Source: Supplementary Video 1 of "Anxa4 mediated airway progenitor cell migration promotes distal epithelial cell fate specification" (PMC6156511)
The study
The authors film lungs removed from mouse embryos and kept in culture, follow single airway epithelial progenitor cells while airway buds form, and test what FGFR2/ERK1/2 signalling and the annexin gene Anxa4 do in their behaviour and fate.

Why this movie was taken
It is the basic description of normal cells, labelled WT in the frames. The lung is from an E12.5 Shh-CreER/+; Rosa26-mTmG embryo whose mother received one dose of tamoxifen at E9.5. This switches on membrane GFP (green) in a mosaic of airway epithelial cells, so individual cell outlines can be seen; unlabelled cells and surrounding tissue appear dark. The field is the bud tip of the first lateral branch of the right caudal lobe (RCd.L1). Single panel, two-photon microscopy, stacks of 25 optical sections 5 µm apart, one stack every 10 min for 5 h (31 time points; printed clock in h:min). How the stacks were displayed is not stated. No scale bar in the frames.

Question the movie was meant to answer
How do individual epithelial cells in an airway bud tip move and change shape over five hours, and does this depend on their position in the bud?

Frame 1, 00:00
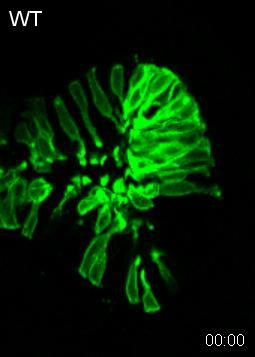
The bud tip is a blind-ended epithelial tube, one cell layer thick but pseudostratified: each progenitor is a thin column with its apical end on the lumen and its basal end on the outer surface, against unlabelled mesenchyme. In developing lungs generally, mesenchymal FGF10 acts through epithelial FGFR2 and ERK1/2 to drive budding (PMC7835514). In many pseudostratified epithelia, nuclei shuttle along the cells and rise to the lumen for division (PMC5122735); I assume the same here, although nuclei are unmarked. The mosaic membrane GFP lets us ask whether cells keep their places and shapes through this, and whether cells at the tip behave differently from those toward the stalk.

At the start the labelled cells radiate around a narrow lumen that continues toward the stalk. Isolated cells on the flanks are bottle- or spindle-shaped, with a swollen body, probably holding the nucleus, at differing depths and a thin neck reaching the lumen. Small bright patches lining the lumen are probably apical ends of cells whose bodies lie outside the displayed plane. Several cells near the lumen are rounder, and one toward the stalk keeps a basal process; these may be nearing or in mitosis, though a still frame cannot prove it. The packed, strongly labelled group at the distal end could be sister cells or several independently recombined neighbours.

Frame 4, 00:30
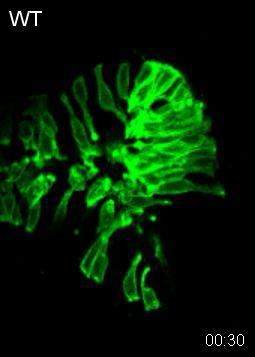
A progenitor on the flank toward the stalk now appears rounded at the lumen, which fits mitosis at the apical surface. At 00:00 only a slender process is in view; by 00:10 a spherical body sits beside the lumen and still trails a thin basal process. The body must have lain outside the displayed plane at 00:00, so the rounding itself is not seen. Its outline stays round at 00:20, then becomes irregular with bright membrane inside by 00:30. That could be the start of cytokinesis, but overlapping membranes would look similar. The already rounded cell nearer the stalk loses its sphere over the same half hour and shows two bright apical ends by 00:20–00:30, perhaps after dividing. Opposite it, another round body bulges into the lumen until 00:20 and is gone by 00:30, so division or a shift out of plane is possible there too.

On the opposite flank, two spindle-shaped cells shift their swollen bodies toward the lumen as their basal portions thin, consistent with apical nuclear migration. Beside the tip cluster, a short oval cell near the lumen tapers and extends a process basally, possibly a daughter re-elongating, or a process entering view.

Neighbours largely keep their order, so motion is so far mostly within each cell's own axis.

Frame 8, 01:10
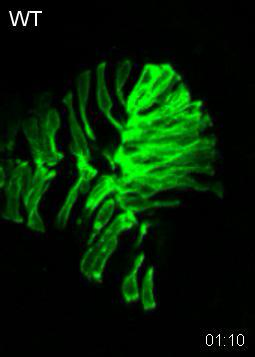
The progenitor that rounded at the lumen now appears to have divided, and its presumed daughters are returning to columnar shape. By 00:40 its body has become lobed and forked, with two basal limbs below a shared apical region. The longer limb follows the course of the process the mother kept and thickens into a column by 01:00; the shorter ends in a small body near the lumen. This strengthens the cytokinesis reading and suggests unequal inheritance: one daughter keeps the basal process while the other must probably regrow one. In intestinal organoids, a basal process likewise tethers the mitotic cell and can pass to one daughter, helping sisters separate (PMC5702049). An overlapping neighbour could still supply the short limb.

Nearer the stalk, the compact cells beside the lumen also stretch into slender columns reaching the outer surface, fitting recovery after division and basal nuclear return. The outermost flank cell straightens its curved neck and smooths into a tapered bottle, but stays widest near its base, so its nucleus has probably not moved far.

Inside the tip cluster, an oval gap present at 00:40 narrows to a slit by 01:10, probably an unlabelled progenitor lengthening again. Labelled neighbours keep their order and stay radially elongated, so shape cycling continues without obvious migration.

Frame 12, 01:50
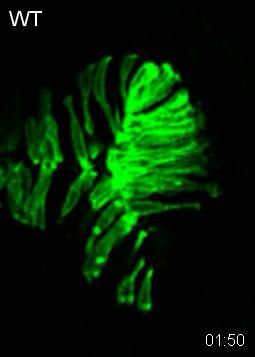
Progenitors keep cycling their cell bodies between lumen and basal surface, and neighbours still keep their order. The solitary radial cell beside the tip cluster has its body near the lumen and lengthens its thin basal process mainly by 01:30; afterward the process holds its length and ends in a small foot. This could be a daughter regrowing basal contact after division, although a process tilting into the displayed plane would look similar.

In the stalkward group, a basally swollen cell becomes a spindle with its body closer to the lumen and a faint basal process, fitting apical nuclear migration.

Position also changes subtly: on the flank next to the tip, basal ends lean distally while apical necks stay near the lumen, and two of them converge. Within the cluster, a dark cleft lengthens to the outer surface, so labelled cells part there, probably around an unlabelled neighbour whose body has shifted. These cells are tilting and being locally displaced, with no clear migration through the epithelium.

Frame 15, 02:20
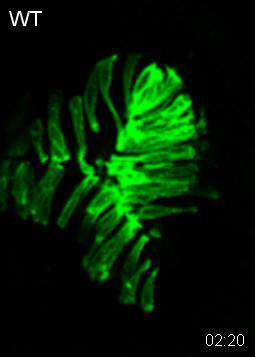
The tip cluster is now loosening, and its progenitors probably include one passing through mitosis. At 02:00 a rounded membrane profile with a dark centre sits at the lumen; it is still oval at 02:10 and breaks into irregular bright membrane by 02:20, which fits rounding followed by division, though overlap hides any daughters. Two smaller round profiles seen only at 02:00 are too brief to interpret. Just distal to this cell, labelled neighbours part from the lumen outward, the gap lengthening toward the basal side; an unlabelled cell probably occupies it. The earlier distal cleft partly closes, then reappears narrower, so such separations are local and changeable.

On the stalkward flank, a spindle cell fills its basal end and thins to a curved apical neck, consistent with basal nuclear migration; its counterpart across the lumen becomes a blunt-ended column. Nearer the tip, the two tilting flank cells continue converging basally while their apical ends stay apart. Order is otherwise largely kept.

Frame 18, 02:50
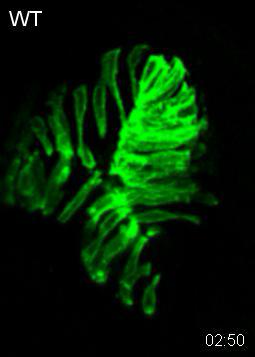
Progenitors on the flanks are mainly redistributing their cell bodies, several of them basally, as the bud tip begins to widen. Beside the tip cluster, a slender column gains a swollen basal end above a thin apical neck, and the most distal labelled cell on the opposite flank becomes a clear bottle; both fit basal nuclear migration. Another flank cell thins at mid-length, mostly by 02:40, leaving basal and apical swellings. A single nucleus cannot explain both, so one is probably displaced cytoplasm or an overlapping cell.

The converging pair beside the tip separates: one cell now shows as a shorter, separate spindle, so their basal contact was transient or apparent only, through overlap. On the distal wall, however, the bottle's two neighbours now overlap at their basal halves while their apical ends stay apart, the same wedge-like arrangement.

In the cluster, both gaps close near the lumen, restoring a nearly continuous apical border, so the loosening was reversible. Presumably the intervening unlabelled cells shifted their bodies. Round profiles at 02:40 are too brief to call mitoses. Between 02:30 and 02:50 the two sides of the bud spread apart by about 5%, perhaps through growth, while neighbour order broadly persists.

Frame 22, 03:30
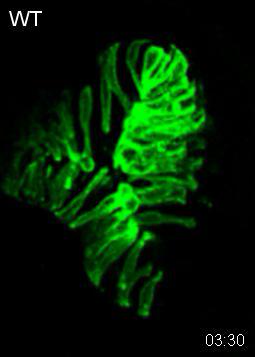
A progenitor in the tip cluster is now probably in mitosis or just divided: beside the lumen a rounded membrane outline emerges by 03:10, and by 03:20 it clears to two dark centres with bright membrane between them, still present at 03:30. This fits late cytokinesis or a fresh pair of daughters, though two overlapping rounded cells would look alike. On the neighbouring distal wall, a ring at 03:20 becomes two adjoining apical profiles by 03:30, which could be daughters or overlapping cells. Farther along that wall, another body is round at the lumen at 03:00–03:10 and merges into bright apical membrane by 03:30, a further possible mitosis.

Beside the cluster, the short spindle lengthens basally while its apical end barely moves, and it again meets its neighbour's basal side, so their contact is intermittent. The pair on the distal wall stays wedged, basal halves together and apical ends apart. Further stalkward, the cell with two swellings keeps its basal body while the apical one shrinks to a small sphere, more like displaced cytoplasm or an overlapping cell than mitotic rounding.

The most distal bottle cell fills out toward its apical end, fitting apical nuclear migration. Stalkward cells become hard to follow, perhaps by tilting out of plane; traceable neighbours elsewhere largely keep their order while the bud goes on widening.

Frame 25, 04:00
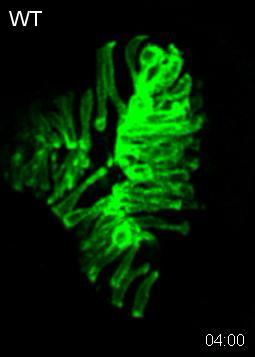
The presumed daughters in the tip cluster stay compact beside the lumen. The two dark-centred profiles blur at 03:40, then lie side by side, unequal in size, at 03:50 and 04:00, neither yet columnar. Their persistence supports a recent division, though overlap could still mimic a pair. Across a small gap, the paired apical profiles lose their round outlines by 03:40, so they may have been daughters re-elongating. Farther along that wall, a bright ring stands near the lumen at 04:00, possibly a cell entering mitosis; it lies where a rounded body was seen at 03:00–03:10, so one slow cell and two successive cells are both possible. The round profile at the tip cluster's outer end lies basally, so it more likely marks a cell body or oblique section than mitosis.

The solitary radial cell loses about 15% of its visible apical-basal length as its foot broadens, so it shortens or tilts out of plane. On the flank beside the cluster, the short spindle gains a small apical bulb while still touching its neighbour basally. The next bottle cell's neck thickens, consistent with apical nuclear movement, while two cells across the lumen widen basally and meet there. Neighbour order largely holds.

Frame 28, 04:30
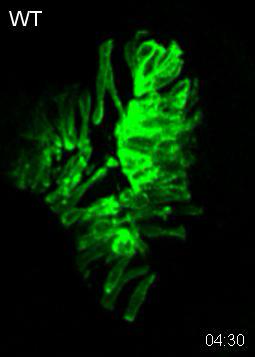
The progenitor farther along the distal wall now probably passes through mitosis: its rounded outline at the lumen persists through 04:10, then breaks into irregular, bright membrane by 04:20. A smaller ring with one thickened side at 04:30 could be a daughter, though overlap prevents a count. The presumed daughters in the tip cluster stay compact beside the lumen, so re-elongation, if that is their fate, is still at an early stage. Two faint rings between these sites first appear at 04:30 and may be newly rounded cells or oblique sections.

The solitary radial cell goes on shortening and broadening its foot, its visible length down by more than a quarter since 03:30, while the flank cell beside the tip keeps its length. This may be local thinning of the wall, or the cell tipping out of plane.

At the cluster's outer end, the basal round profile lengthens into a teardrop tapering toward the lumen, supporting a cell body in a column rather than mitosis. The adjacent cleft deepens toward the lumen by 04:30, probably around unlabelled cells. The two touching flank cells hold their basal contact while their apical ends stay apart, and the short spindle's apical bulb smooths into a blunt taper, arguing against mitotic rounding. Traceable neighbours keep their order.

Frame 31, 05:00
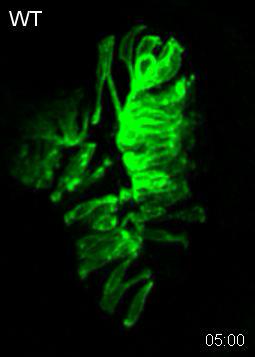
Progenitors end the movie still dividing at the lumen without visibly trading places, in a bud whose front is now about a fifth wider than at the start. On the distal wall, the presumed post-mitotic cell breaks into apical patches by 04:50, and by 05:00 broad columns extend basally from there. This fits daughters re-elongating, though overlap hides which columns are theirs. Beside it, another cell, faintly round at 04:30, becomes a clear ring at 04:40, still present at 04:50, then an irregular oval reaching the lumen: probably another mitosis. The two faint rings nearby persist to 04:40 and could be daughters, but disappear by 04:50.

The cleft near the cluster's outer end closes at the lumen but remains basally, so apical contact was probably restored. A dark-centred outline there, nearer the lumen at 05:00, is too new to call mitotic. The short spindle thins apically while staying joined to its neighbour basally, fitting basal nuclear migration.

Over five hours, cells cycle shape, tilt and form transient gaps while traceable neighbours keep their order. Nearly all the widening comes after 02:30: cells at both ends of the front are carried outward while its middle does not advance, which probably marks early bifurcation. The apparent synchrony of nearby mitoses may be chance, and tip-versus-stalk differences remain unresolved because stalkward cells are harder to follow.

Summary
The bud tip is a pseudostratified epithelial tube whose progenitors span from lumen to basal surface. Across such epithelia, nuclei generally move apically for mitosis and return basally (PMC5122735). The membrane label shows matching shape cycles, although nuclei are unmarked. A stalkward progenitor is round at the lumen by 00:10, keeping a basal process, and appears divided by 01:10. Probable mitoses follow in the tip cluster (02:00–02:20, and a pair visible from 03:20) and along the distal wall (03:00–03:30 and 04:00–05:00). Flank cells alternate between bottles, spindles and columns. Gaps between cluster cells open and close, probably around unlabelled neighbours. Traceable cells tilt and are carried with the tissue, largely keeping their order.

The bud also changes form. Its width changes little until about 02:30, then grows to about a fifth more than at the start by 05:00, while the rounded dome becomes a flatter front that does not advance. In lung generally, the tip dilates and flattens before it bifurcates (PMC7835514), so this is probably early bifurcation, though tissue turning through the displayed plane could contribute. In the paper's other movies, one more control bud widens by about a third and the Fgfr2-deleted bud by under a tenth; these are single buds.

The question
Partly. Individual cells mainly redistribute their bodies along the apical-basal axis, round and apparently divide at the lumen, re-elongate, and lean relative to neighbours. I see no clear neighbour exchange, but movement in depth or inside the dense cluster could be missed. Position does matter for displacement: after 01:30, cells at the two ends of the front are carried outward by about one to two rounded-cell diameters, while the middle of the front stays near the midline and does not advance. This looks like tissue carried outward in order; active migration cannot be told from passive carriage. Shape may also depend on position: the solitary cell on the distal wall loses about 40% of its visible length between 01:30 and 05:00, and columns in mid-front shorten by about a third, while a flank cell beside the tip keeps its length. Tilting out of plane could contribute. Probable mitoses occur in the tip cluster and along the distal wall, and earlier toward the stalk. A true tip-versus-stalk difference in motility is not established, because stalkward cells blur and there is no scale or fixed reference.

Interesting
First, pairs of cells meet basally while their apical ends stay apart at three places: the flank beside the tip (intermittent, then lasting from about 03:30), the distal wall (from about 02:50) and the stalkward flank across the lumen (from about 03:30). Such wedging could help bend the wall where the widening tip joins the stalk, but it is not confined to one position. Contact confidence is moderate, mechanism low. Three-dimensional segmentation and local myosin inhibition or laser cuts could test it.

Second, after the stalkward division (00:30–01:10), one presumed daughter seems to keep the mother's basal process. In intestinal organoids, unequal basal tethering helps sisters separate (PMC5702049); here it might affect matrix or FGF signalling, and perhaps fate. Confidence is low to moderate because of overlap. Sparser labelling, a nuclear marker, faster imaging and an ERK reporter could test it.

Third, the front flattens, widens and perhaps thins while probable mitoses continue along it. Division may supply cells for bifurcation, or the wall may be reshaped by mesenchyme or lumen pressure. I am fairly sure of the shape change, unsure of its cause. Blocking mitosis, altering pressure or removing mesenchyme would help separate these.

